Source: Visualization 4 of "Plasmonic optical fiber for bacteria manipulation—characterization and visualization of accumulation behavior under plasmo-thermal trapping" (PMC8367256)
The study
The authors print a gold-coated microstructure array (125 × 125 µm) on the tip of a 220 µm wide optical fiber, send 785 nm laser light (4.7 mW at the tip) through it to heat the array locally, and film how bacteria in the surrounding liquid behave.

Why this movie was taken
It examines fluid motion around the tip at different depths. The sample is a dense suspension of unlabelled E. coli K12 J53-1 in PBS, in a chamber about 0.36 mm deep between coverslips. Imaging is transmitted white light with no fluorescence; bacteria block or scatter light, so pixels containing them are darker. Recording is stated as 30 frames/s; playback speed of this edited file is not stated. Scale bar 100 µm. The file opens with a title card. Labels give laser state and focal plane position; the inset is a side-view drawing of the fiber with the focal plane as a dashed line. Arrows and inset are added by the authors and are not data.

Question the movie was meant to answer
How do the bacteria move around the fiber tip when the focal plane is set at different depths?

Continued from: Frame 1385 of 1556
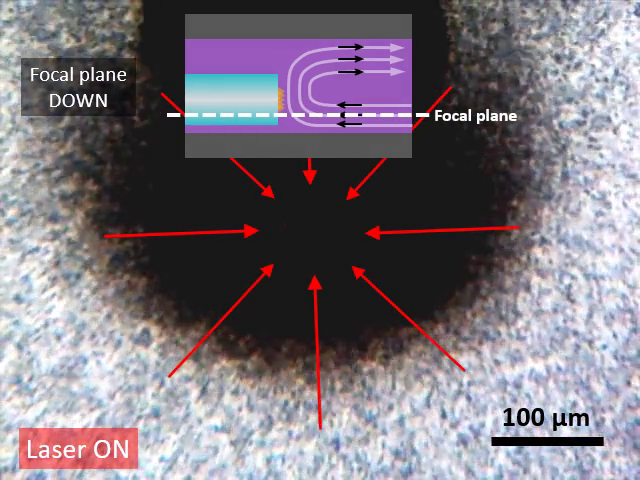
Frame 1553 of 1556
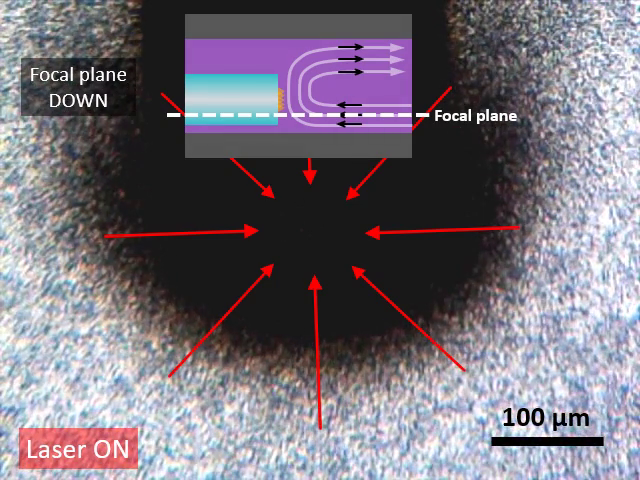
The E. coli still stream toward the tip, but a growing share of those in view now barely move, as expected where the focus nears the lower glass. Over 5.6 s (assuming real-time playback) the grain becomes finer and the fiber edges blur, so the focus is sinking although the drawing stays still. At first most cells move inward at about 33 µm/s. Toward the end the moving ones still travel at about 30 µm/s, while many others creep inward or stay in place for half a second or more. Water at the glass must be still, so cells in that layer should hardly be carried, and some may have settled or stuck there.

The crowd has probably grown a little. Compared with the first view of this lower level about 40 s earlier, its rim lies roughly 7 µm farther out ahead of the tip and at the sides, and its dark area is about 9% larger. Small focus differences could contribute. Slow growth under fast inflow would mean that most arriving cells leave with the rising water and only a small fraction are kept.

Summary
A gold-coated fiber tip, heated by laser, warms nearby water. The warm water rises, draws cooler water in below and pushes it out above, carrying E. coli with it. From the first live view (about 5 s, assuming real-time playback) to the end (about 52 s), the laser is labelled on and a dark crowd of cells reaches roughly 130 µm ahead of the tip; its build-up is not shown.

At the lower plane (about 5–10.5 s), cells stream toward the tip at about 30 µm/s. As focus rises (about 11 s), the drift passes through zero and reverses. Cells then move outward at 20–28 µm/s, slowing to about 19 µm/s near the upper glass (18–25 s). On the descent the outflow weakens (31–35 s), nearly vanishes near the fiber axis (36–39 s), and turns inward again (from about 40 s), regaining about 30 µm/s. At the end, many cells near the lower glass barely move.

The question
The movie answers it. Below the fiber axis E. coli move toward the tip from all visible sides (frames 154–320 and 1200–1553); above it they move away (frames 345–1060). Between lies a layer with almost no sideways motion (frames 330–345 and 1065–1181). The reversal occurs in both directions of focus travel with the laser on, so it depends on depth, and the shared direction shows flow rather than independent swimming. The authors' arrows agree, though their drawn plane lags the real focus. This movie has no laser-off view. In the companion recording of the tip labelled ×1, cells show no drift with the laser off and flow inward at a similar speed with it on, which supports heating as the cause. The rising and sinking parts of the loop are inferred.

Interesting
1. Water crosses the crowd's radius in a few seconds, yet at the same plane the crowd grows only about 7 µm in radius in 40 s. Most arriving cells probably leave again. In related work, inert beads in water hardly gathered, Klebsiella gathered in PBS but not in deionized water, and this non-motile species gathered strongly, which the authors attribute to thermoelectric attraction (PMC10353699). Motile E. coli in buffer also swim toward warmth (PMC5578741). I am confident of the inflow, moderately confident of the growth, and unsure of the mechanism. Comparing killed, non-motile and beads in the same buffer would separate these.

2. Outflow slows near the upper glass, and many cells near the lower glass hardly move. Wall friction explains both; settling or sticking may add to the second. I am fairly confident of friction. Confocal tracking within 20 µm of each glass, with the laser on and off, would test it.

3. Inflow (about 30 µm/s) is slightly faster than outflow (about 25–28 µm/s). Water may be squeezed through a thinner layer under the fiber. Confidence is moderate, because focus depth blurs layers together. A full velocity profile at known depths, compared with a fiber placed higher in the chamber, would test this.

